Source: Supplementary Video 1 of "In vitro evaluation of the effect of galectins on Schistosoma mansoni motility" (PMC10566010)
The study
The authors keep adult pairs of the parasitic trematode Schistosoma mansoni (Puerto Rican strain, recovered from infected mice) in culture and test whether the sugar-binding proteins galectin-1, galectin-2 and galectin-3 (recombinant mouse proteins, 10 µM) act directly on the worms. Praziquantel (10 or 100 µM), an anti-schistosome drug, is the positive control; PBS and DMSO are the solvent controls.

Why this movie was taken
It is one of seven videos from the motility assay. Worms were kept one pair per well in serum-free RPMI-1640 at 37 °C, 5% CO2 for 24 h with one treatment, then filmed under a stereo microscope and scored for motility from 0 to 4. Single panel, transmitted light, no fluorescent marker; the worm is dark on a pale orange background. The file carries no treatment label; from the file order it may be a solvent control, but this is unsure. Frame interval and scale are not given.

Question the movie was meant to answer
What are the posture and movement of the adult worm after 24 h in this condition?

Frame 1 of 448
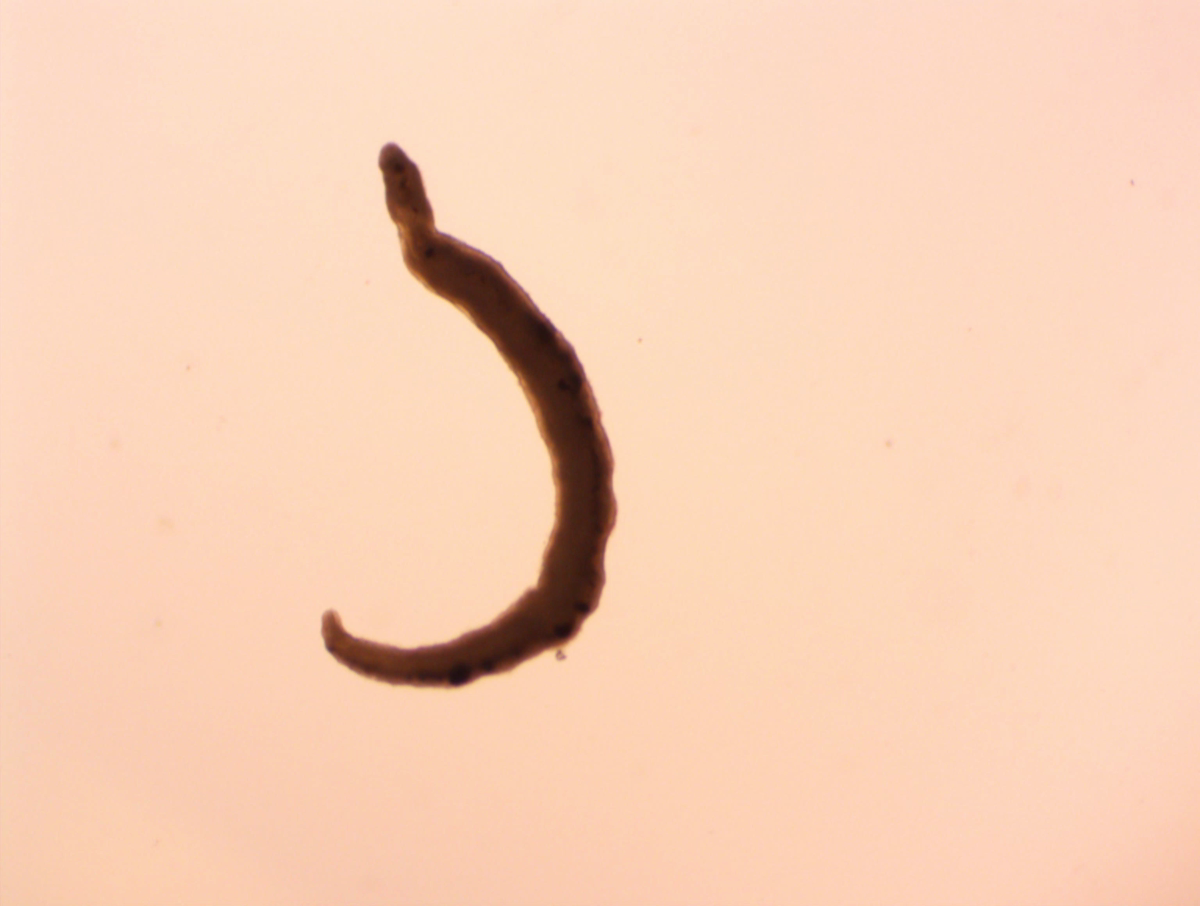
This is an adult *Schistosoma mansoni*, a flatworm that lives in mesenteric veins, where it feeds on blood and holds to the vessel wall with an oral and a ventral sucker. It is probably a male: a slender forebody meets a much broader trunk at a neck-like step, where in males the ventral sucker lies and the body edges begin to fold into the gynecophoral canal that holds the female. No female can be made out; she may be hidden in the canal or outside the field. The dark patches along the trunk and toward the tail are probably haemozoin, the pigment left in the blind gut from digested haemoglobin.

Having no rigid skeleton, the worm moves by setting circular, longitudinal and dorsoventral muscles under the tegument against its own tissue, under neuronal control. Calcium drives these muscles, and in other work praziquantel opens the TRPM_PZQ channel, giving calcium influx and spastic paralysis. The assay asks whether galectins, by binding surface sugars, also disturb movement.

Here the worm is extended in an open C with a hooked tail tip and a gently scalloped outline, not tightly shortened or coiled as in strong praziquantel contraction. That suggests retained muscle tone, but one frame cannot show motility.

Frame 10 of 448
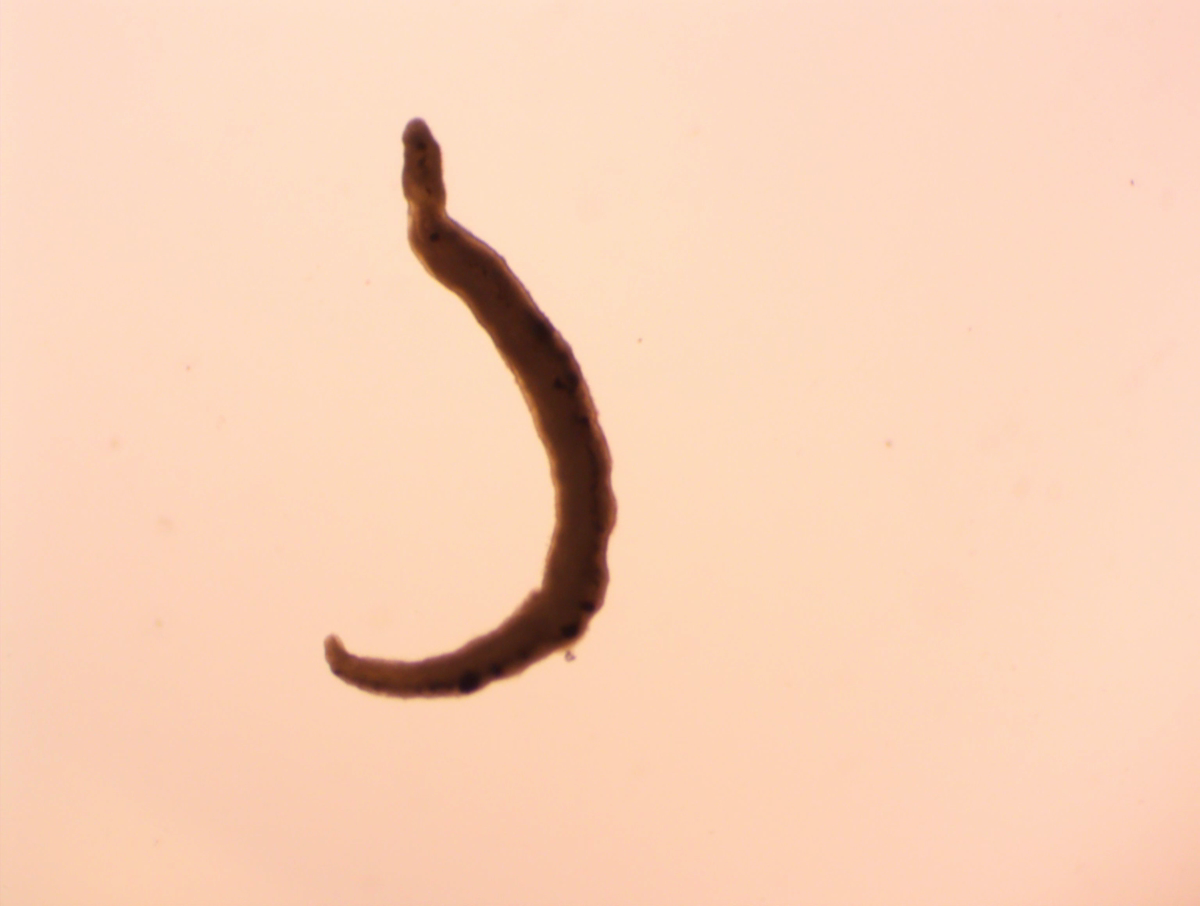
The worm is alive and bending its body: after a near-still start, it opens its C-shaped curve in the second half of this interval. The head end swings outward and the tail moves the opposite way, while the middle of the trunk barely shifts and particles in the medium stay put. Opposite movement of the two ends around a steady middle fits muscle action better than drift or a current.

Probably the longitudinal muscles on the inner side of the curve relax while those on the outer side shorten, straightening the worm with little change in overall length or width. The forebody also turns relative to the trunk at the neck.

This is direct evidence of motility after 24 h, which the first frame could not give, and it argues against complete spastic paralysis. The movement is modest and neither sucker can be seen gripping, so a motility score or a treatment cannot yet be inferred.

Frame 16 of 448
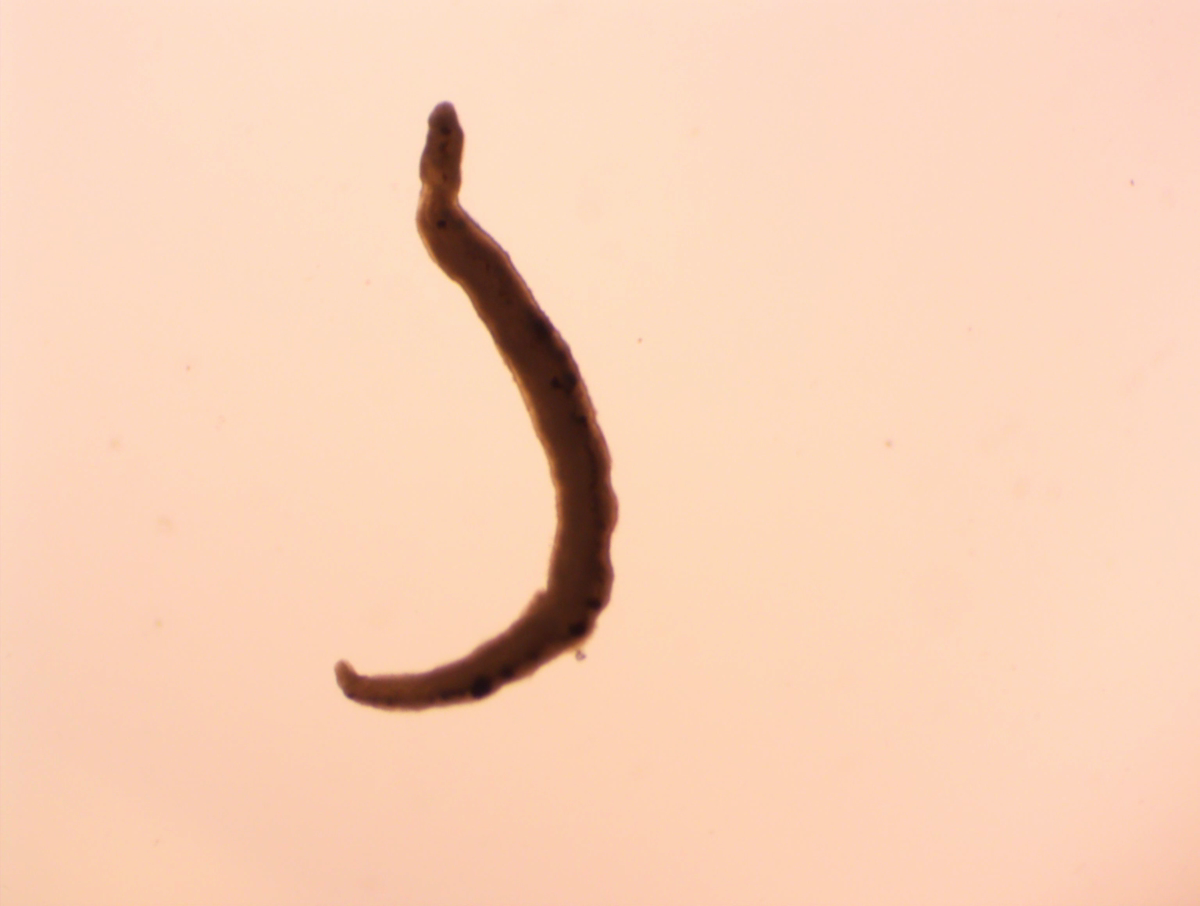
The worm keeps straightening in one continuous movement with no reversal or twitch. The head end swings outward, the tail moves the opposite way, and the middle of the trunk again acts as the pivot. The anterior trunk straightens by about 5 degrees, but the forebody turns roughly twice as far, so the neck region adds a substantial bend of its own.

The tail tip keeps its small hook while the rest of the curve opens, which suggests that muscle tone differs along the body. The pigment patches keep nearly the same spacing along the trunk, so they ride with the body wall, and neither gut transport nor marked lengthening is evident.

Such a smooth opening could be active shortening of the longitudinal muscles on the outer side, or relaxation on the inner side with elastic recoil; the movie cannot separate these. No peristaltic wave or crawling appears. The worm is moving without spasm, but one bend still does not set a motility score.

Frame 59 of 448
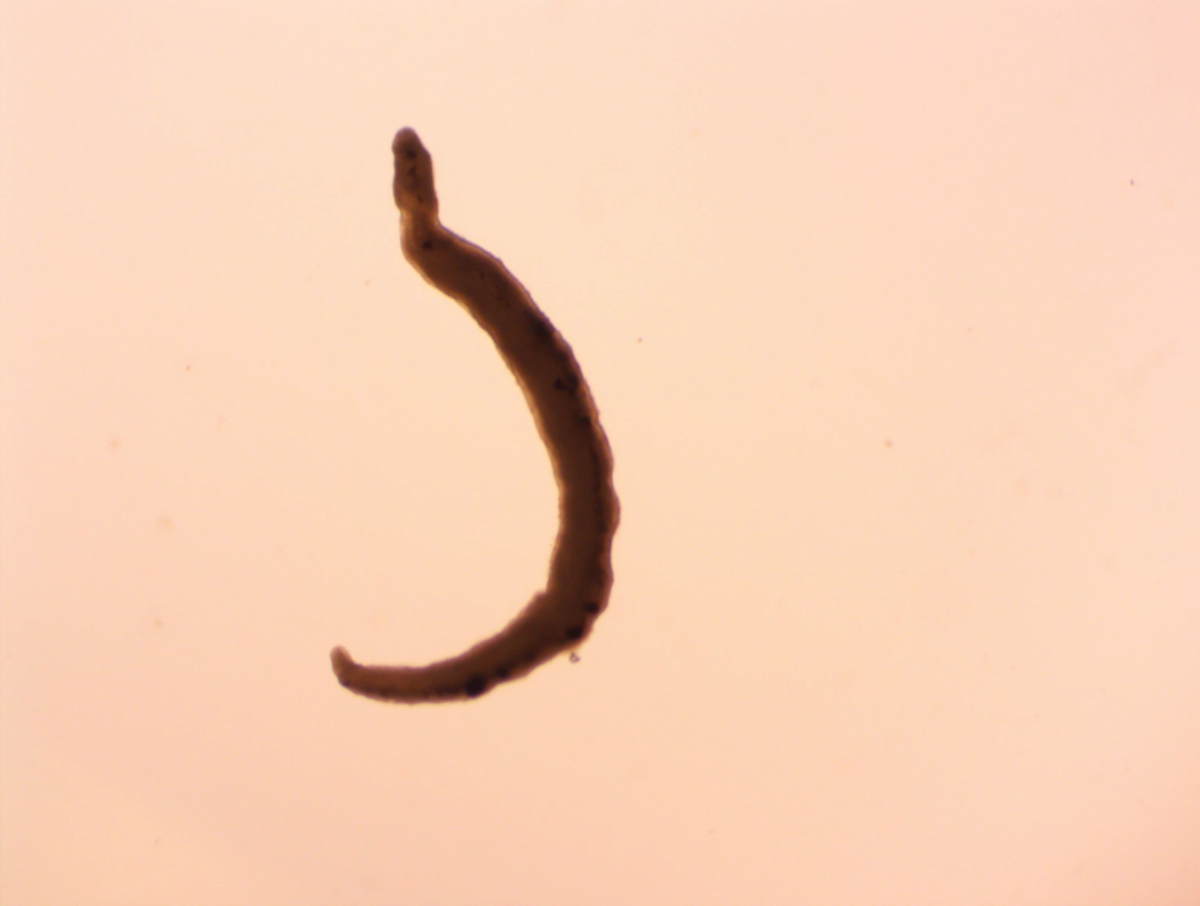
The worm has reversed its bend. It finished opening early in this interval, held almost still for a moment, and is now curling back toward the inner side of the C. The closing starts gradually and gains speed, bringing the head end past where it began the interval. The tail keeps lowering a little while the head end is already turning back, and lifts only about ten frames later. Free particles stay put, so the body is moving itself.

Most of the new curvature is in the anterior trunk, just behind the neck. The forebody turns with it at nearly the same neck angle, so it is probably being carried more than bending independently.

Longitudinal muscles on the inner side are probably now shortening while those opposite lengthen. Elastic recoil alone would not easily explain opening, pausing and closing again, so the reversal favours alternating motor drive, although the opening itself could still have been partly passive. The front's lead suggests that closing is started anteriorly and recruits the tail afterwards; slower hind muscles could do the same. The trunk neither shortens nor thickens visibly, which fits local bending rather than whole-body spasm. It remains bending in place, without crawling.

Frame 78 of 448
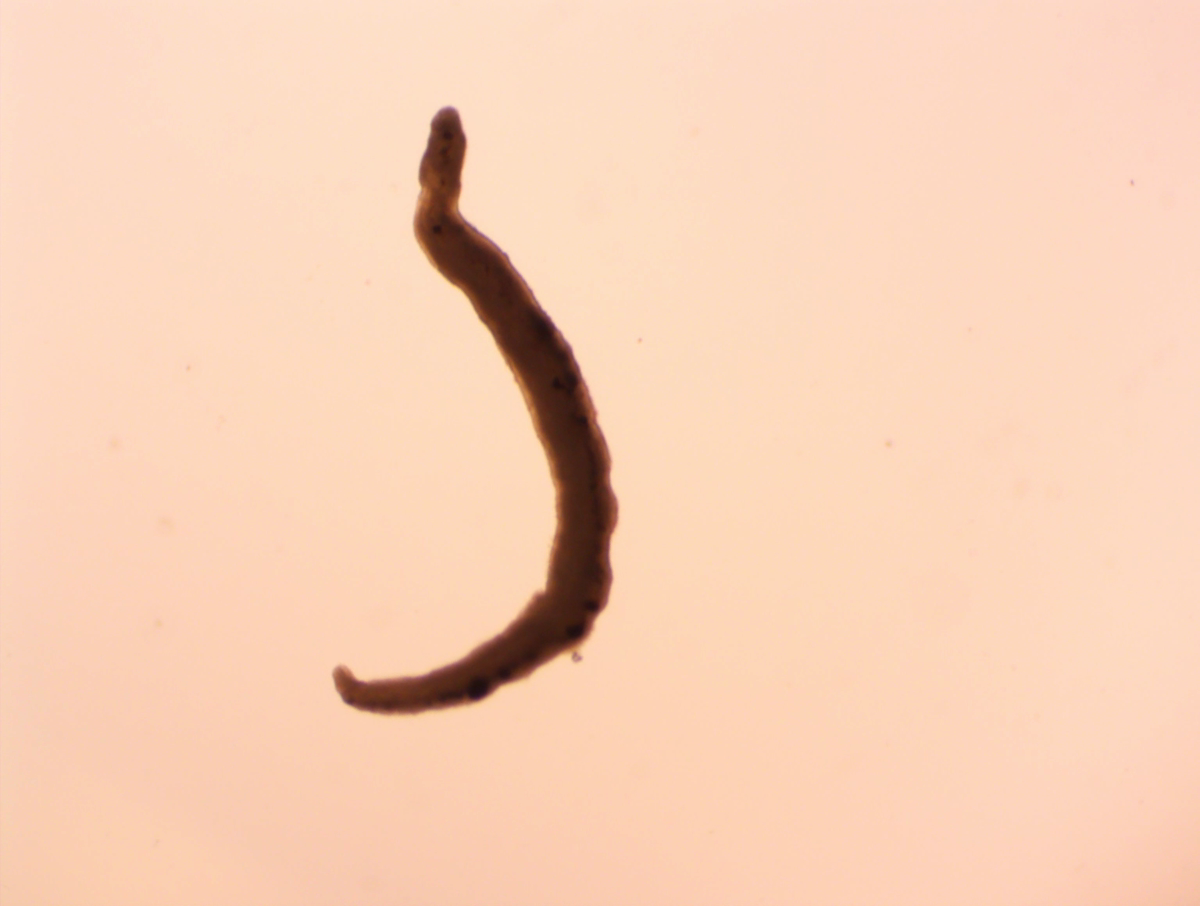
The worm reverses again: closing fades early in this interval, the body holds nearly still, and then the C reopens with gathering speed. The head end swings outward past where it began the interval and the tail swings away from it, while the pigment patches in the mid-trunk barely shift, so the same region again serves as the pivot. Front and tail turn around within two or three frames of each other, much closer together than at the previous reversal. The anterior trunk straightens by about 7 degrees, but the forebody turns about twice as far, so the neck bends outward by itself as well as being carried. The tail hook persists.

A second opening after a closing strengthens the case for alternating motor drive to muscles on opposite sides of the body, although recoil may still assist each opening. In other work, serotonin stimulates schistosome movement (PMC3894222) and acetylcholine relaxes the muscle (PMC4055736); a shifting balance between such signals could underlie these reversals, but this movie cannot show it.

With no visible shortening or thickening, the worm can still relax as well as contract, unlike one in sustained spasm. It remains in place.

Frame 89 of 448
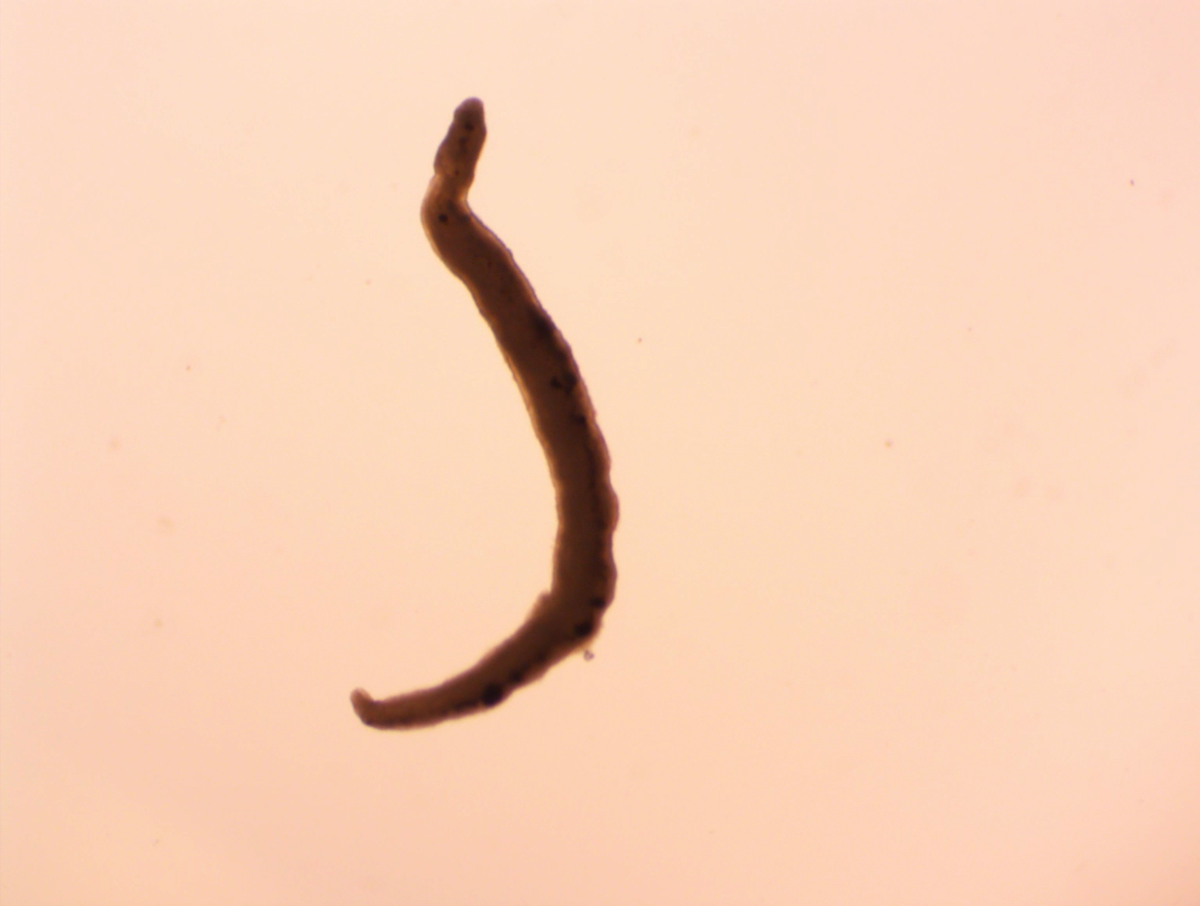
The worm continues the same outward opening, fastest early in the interval and then slowing without reversing. The head end swings outward and the tail swings the opposite way, still pivoting around the pigmented mid-trunk.

The hind body now takes a larger share. The part behind the rear bend turns by about 5 to 7 degrees and the strongly curved rear bend itself opens slightly, while the anterior trunk goes on straightening by about 5 degrees. The forebody again turns about twice as far as the trunk behind it, so the neck keeps adding its own outward bend as it did earlier in this stroke. This suggests that body regions can change muscle tone partly independently, though no wave is seen travelling between them.

The slowing may reflect the driving muscles losing activation, or shortening against stretched tissue and muscle on the inner side; this movie cannot tell them apart. Pigment spacing is almost unchanged, so this is still bending without general contraction, and the worm makes no net progress.

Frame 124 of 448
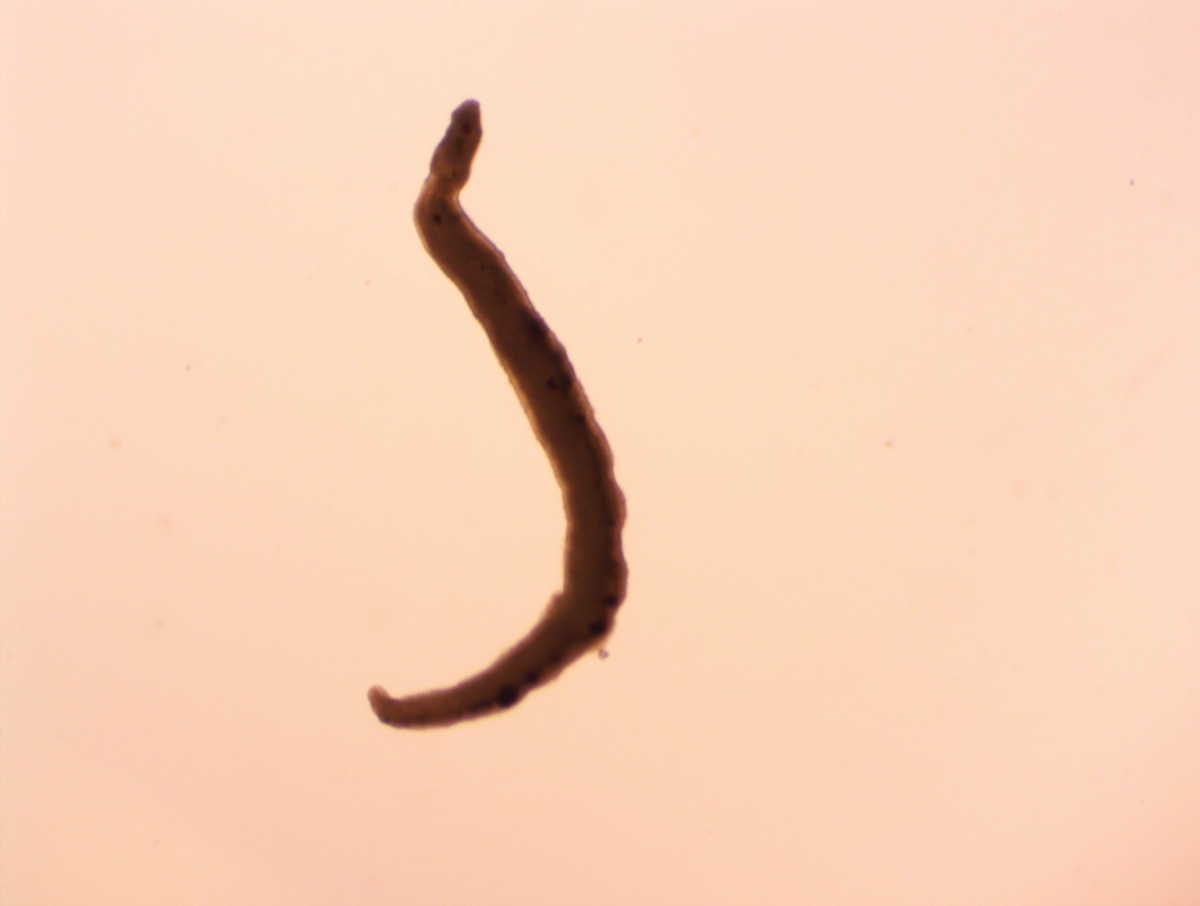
The worm finishes opening, nearly stops, then begins to bend again, with its curvature moved rearward. Early on, the tail swings a little further outward; after a near-still phase it returns toward the head while the neck region moves inward.

The part of the trunk between the anterior pigment patches and the rear bend tilts several degrees, bringing it closer to line with the straight trunk ahead. The bend behind it sharpens by a few degrees, and the pigment-rich rear shifts outward. Probably the inner longitudinal muscles shorten at the rear bend while tone shifts the other way in the mid-trunk, a local exchange of tension that fits regional motor control. It could be the start of a travelling bend, but one small shift does not show propagation.

The forebody keeps nearly its own direction, so the neck angle sharpens slightly. With pigment spacing still steady, this is low-amplitude bending rather than general contraction or crawling.

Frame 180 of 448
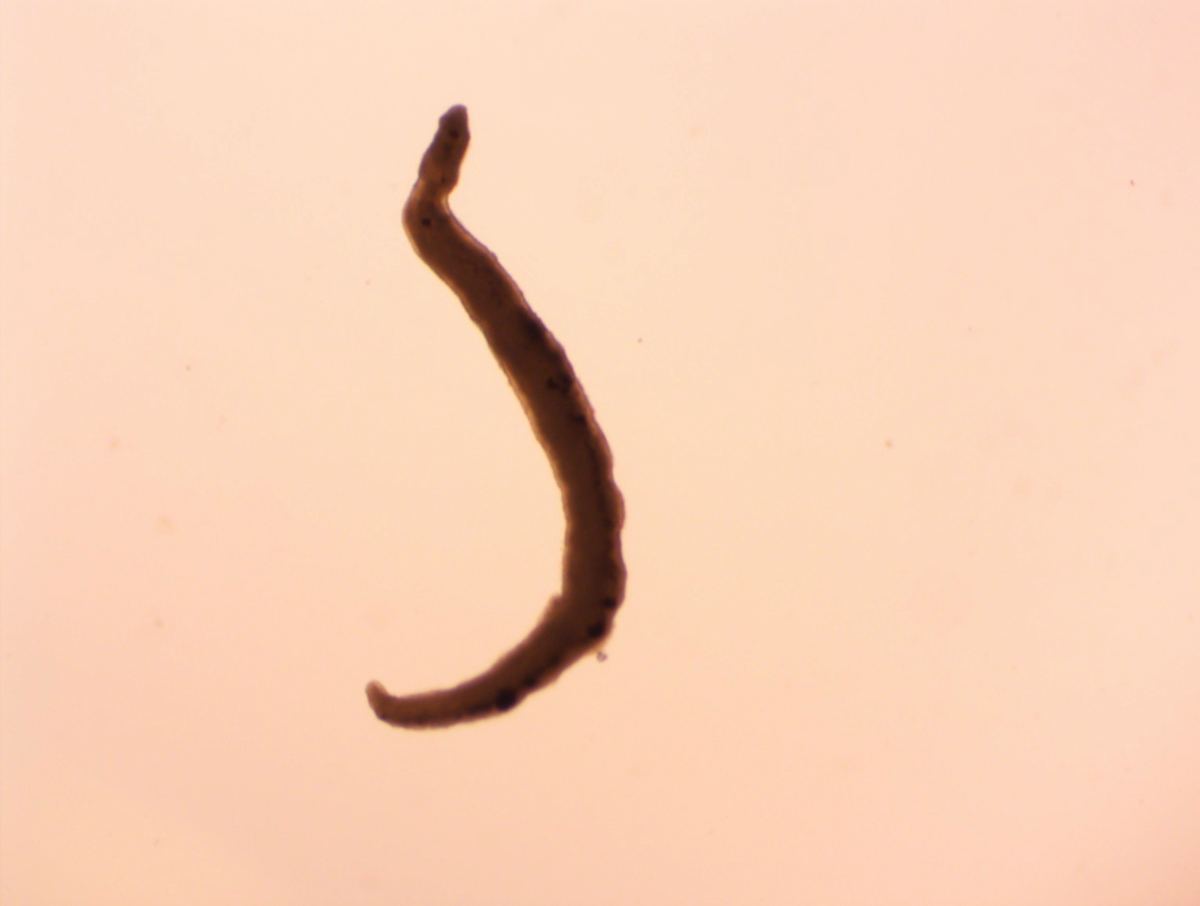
The worm closes the front of its C slightly while its tail makes a small swing of its own. The neck region drifts inward in two steps with a brief slip back between them, and the rear bend and pigment-rich hind trunk stay almost fixed. The tail, meanwhile, lifts a little, lowers by about 5 degrees and lifts again by about as much, a cycle that the front does not mirror. Front and tail therefore seem to receive partly separate drive during this quiet spell, and the previous suggestion of a bend starting to travel along the body gains no support.

The anterior trunk leans inward by a few degrees, but the forebody ends close to its starting direction after wavering by 2 to 3 degrees, so the angle at the neck sharpens slightly. Probably the longitudinal muscles on the inner side of the anterior trunk shorten slightly while those on the opposite side at the neck hold or shorten. Passive bending at the neck is also possible.

Pigment spacing along the trunk is steady, so there is still no general contraction. Movement is now slower and smaller than in the earlier swings, which could be a normal pause or weak drive; this stretch cannot distinguish them.

